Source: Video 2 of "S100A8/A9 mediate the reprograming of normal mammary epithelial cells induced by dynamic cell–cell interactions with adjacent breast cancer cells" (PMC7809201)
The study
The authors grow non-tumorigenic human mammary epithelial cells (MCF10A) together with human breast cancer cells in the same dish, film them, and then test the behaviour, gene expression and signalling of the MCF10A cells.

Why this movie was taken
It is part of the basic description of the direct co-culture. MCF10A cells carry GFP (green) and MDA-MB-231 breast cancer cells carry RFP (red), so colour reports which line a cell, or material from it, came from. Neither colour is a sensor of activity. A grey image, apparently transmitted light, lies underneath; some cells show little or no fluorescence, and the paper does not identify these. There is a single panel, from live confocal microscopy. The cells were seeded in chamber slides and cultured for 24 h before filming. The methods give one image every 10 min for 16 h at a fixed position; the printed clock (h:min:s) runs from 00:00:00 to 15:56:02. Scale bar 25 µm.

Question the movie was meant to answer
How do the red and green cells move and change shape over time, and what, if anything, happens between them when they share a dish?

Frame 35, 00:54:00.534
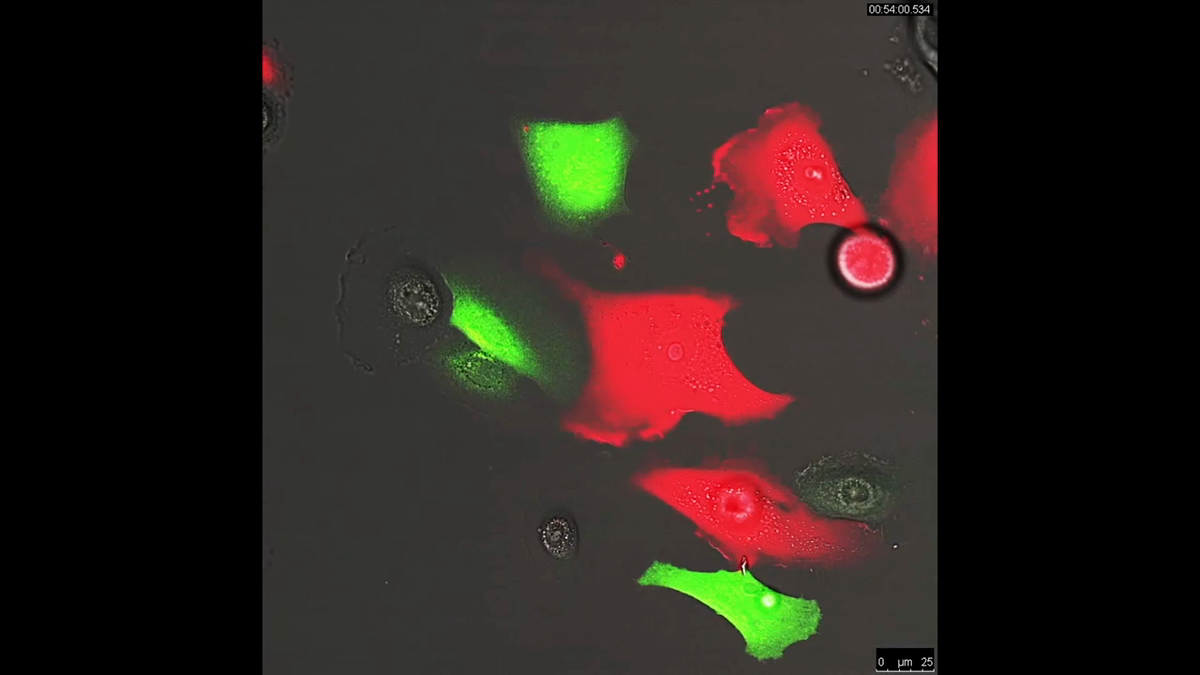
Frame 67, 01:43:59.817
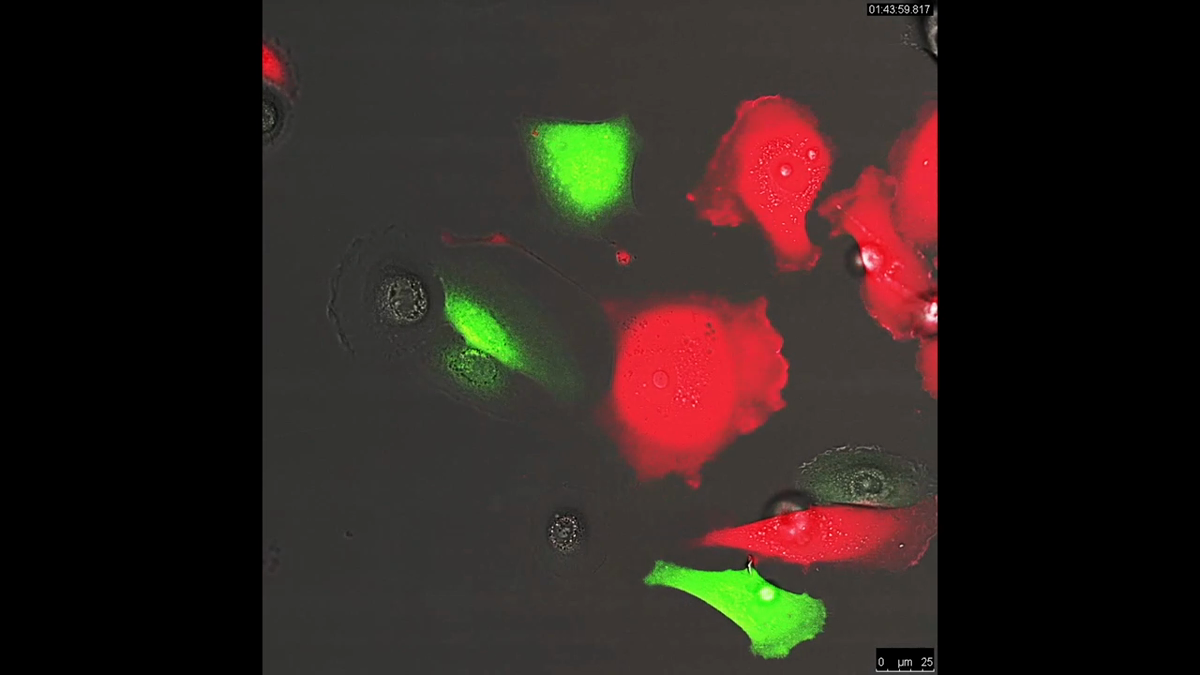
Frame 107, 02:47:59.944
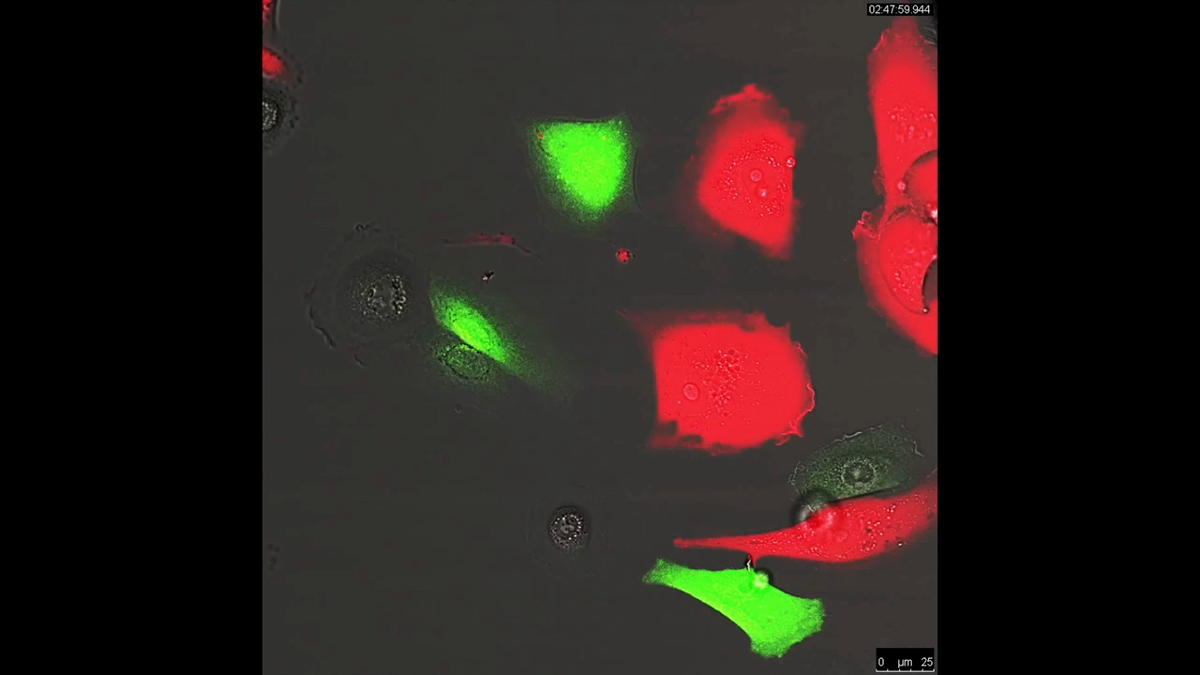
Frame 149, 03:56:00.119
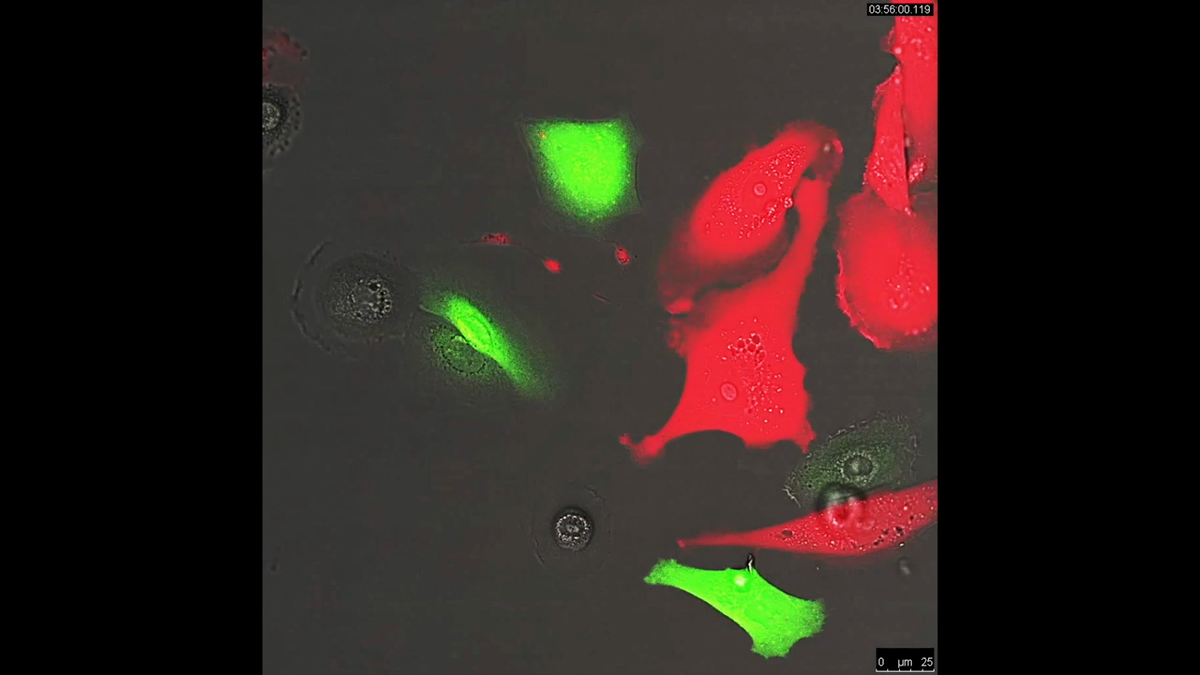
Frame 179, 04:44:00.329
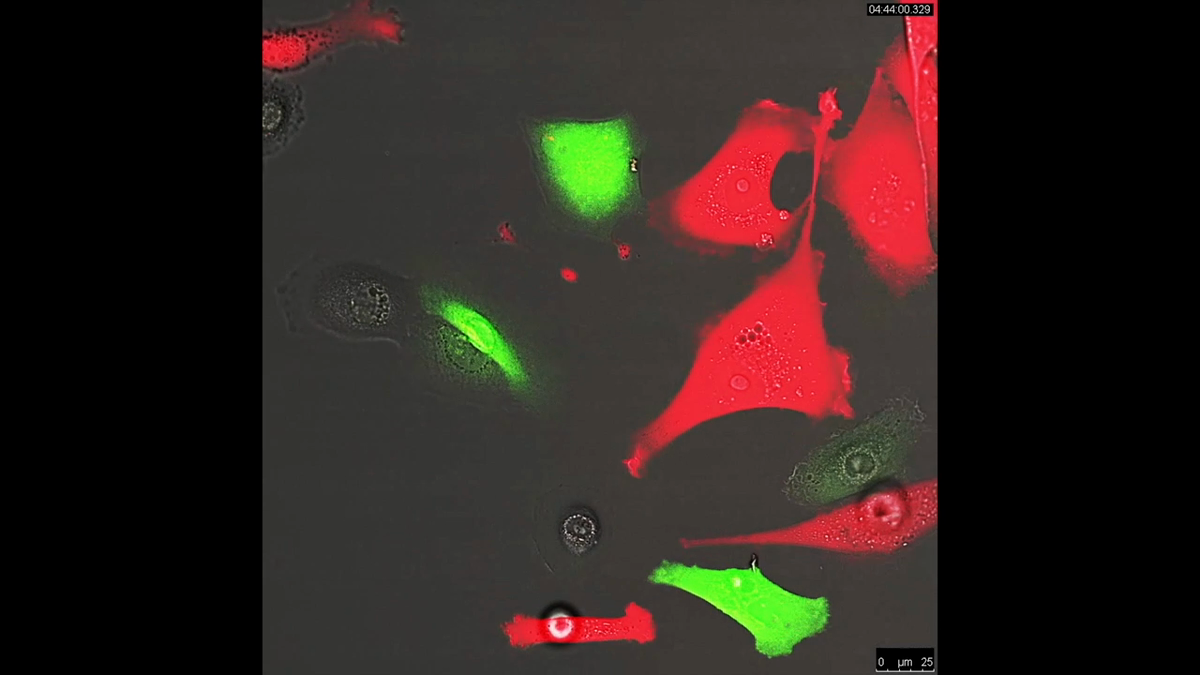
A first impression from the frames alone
Refractile cargo may pass from one cancer cell to another: carried to the margin, left on the trail, then collected. Seen: bright refractile bodies lie near the upper cancer cell's nucleus at about 0:54 to 1:20, and similar bodies sit at its edge by 2:14 to 2:48. Two granular clusters ride its margin and end on its trailing process by 6:36 to 7:16. The process breaks by about 8:14, leaving a cluster of RFP plus dark granules. The central cell's lamella overruns it at 9:20 and leaves it; the large upper cell's edge has it from about 10:26 and keeps a granule there to the end, with little RFP left. Inference: one cancer cell may extrude cargo that another collects. The notes follow the collection but not the possible internal origin. Known: migrating cells can leave organelle-containing vesicles on retraction fibres, including damaged mitochondria. Surface-bound debris swept rearward would look similar.

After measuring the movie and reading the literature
Debris dropped by one cancer cell snags another
In one event, a grain-filled particle that probably rode over the top of a crawling cancer cell was left on its breaking tail beside a scrap of red cell material, and later stuck to the edge of a second cancer cell without visibly going inside.

This is one event, in one movie, between two cancer cells. Tests that would settle it, a z-stack and markers for membrane, dead-cell material and tetraspanins, do not exist here, so the mechanism is inferred.

Seen: two grainy bodies about 4-5 µm wide overlie the upper cancer cell from the first frame, cross its nuclear disc and reach its trailing margin. Only one, B, ends on the thin tail; A stays with the donor. As the tail thins to a fibre and breaks at about 8:06-8:14, red material collects beside B, giving a double cluster: a grey body without RFP of its own and a red cap. A second cell overruns the cluster and leaves it. The large upper cell reaches it at about 10:04 and keeps it at its edge to the end, 5.9 hours. B stays at or beyond the margin, although slight overlap with the edge is possible in the last frame. Contact is shown; uptake is not. RFP loss cannot be measured.

Did the bodies come from inside? More likely they rode on top. The body nearer the nucleus was the more blurred in 7 of 8 same-frame pairs, so it lay at another focal height. No ordinary granule was over the nuclear annulus in 16 of 16 sampled frames. Relative to the nucleolus the bodies moved 28 and 34 µm rearward while the granule cloud shifted about 4 µm. External debris is present, and in Video 1 grains of a red corpse move along one cancer cell.

Against this: one pair reversed; A was already blurred at frames 1 and 18 while off the nucleus, and its sharpness follows time even better than distance; the paths are 30-43 degrees off straight rearward; and the motion is about 18-20 times slower than beads on a lamellipodium. An internal vacuole bulging above the nucleus remains possible, about 20%.

Known parts: crawling amoebae pick up, carry and lose particles by unspecific adhesion; surface beads ride rearward; material on retraction fibres is released and taken up by neighbours, but B predates the tail by about 6 h and is larger than migrasomes. The source paper reports cancer-cell remnants engulfed by MCF10A cells and marks another object in Fig 1c; Fig S1 could not be displayed.

What is left as new is a single example of these steps in sequence between two cancer cells. No frequency, cause or consequence can be claimed.

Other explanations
1. Internal vacuole or phagosome moved rearward, then expelled: about 20%. For: continuous perinuclear-to-marginal path; B becomes sharp and cluster-like among granules at frames 112-132; a bulky vacuole above the nucleus would also blur. Against: crosses the nuclear zone where 0 granules in 16 frames do; granule cloud does not follow; no exit event seen; B lacks RFP. Needs z-stack.

2. Migrasome or mitocytosis product: about 5% for B; plausible but untested for the cap. For: the cap appears where the fibre retracts and breaks. Against for B: present about 6 h before the tail; about 4-5 µm against 0.5-3 µm in a review. Needs tetraspanin and mitochondrial markers.

3. Uptake by the recipient, not exclusive of the others: about 10%. For: attached about 5.9 h; possible edge overlap at 599. Against: B at or beyond the margin through 479-599.

4. Mistaken identity or display artefact: about 5%. The nucleolus crossings are the weak points; repeats only duplicate images.

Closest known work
Nearest opened: PMC6364505 (opened in passages): crawling Dictyostelium pick up microparticles by unspecific adhesion and drag them along (24 of 44 contacts, 55%), and can lose them. Same: adherent crawling cells pick up, carry and lose external particles. Differs: amoeba, artificial beads; hand-over with a scrap of cell material not seen in passages read.
PMC5299216 (opened): beads on a fibroblast lamellipodium move rearward at actin-flow speed, 46.6 nm/s. Same: rearward ride. Differs: much faster, no shedding or hand-over.
PMC9817827 (opened): migrasome review; 0.5-3 µm bodies on retraction fibres, released at breakage, taken up by neighbours. Same: deposit at fibre break, later contact. Differs: B predates the fibre, is larger, and uptake is not seen.
PMC9091308 (abstract only): MCF10CA breast cancer cells use vesicle-rich trails. Same: trail material. Differs: migration guidance.
PMC7809201 (source, opened): lamellipodial remnants taken up by MCF10A, not by cancer cells.
Left as new: one example in which these known steps follow one another between two cancer cells.

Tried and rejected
First sharpness measure used a window partly covering the nucleolus; replaced by the masked one, which kept the direction (7 of 8 pairs) with a smaller contrast for B.
RFP exclusion from A and B over the donor: red clips near 240-255, so it cannot tell inside from above.
RFP loss after contact: not measurable against the saturated recipient.
Frame 312 cap value dropped because the cap merges with the central cell.
B at frames 63 and 67 excluded (overlaps nucleolus). Body positions were picked by eye, then recentred within 3 px in a check.
Full repeat in Video 1: not seen in enlarged areas; not a complete survey.
First script failed on a missing module. Fig S1 image could not be opened.
Searches on MDA-MB-231 trails and efferocytosis gave no close match.

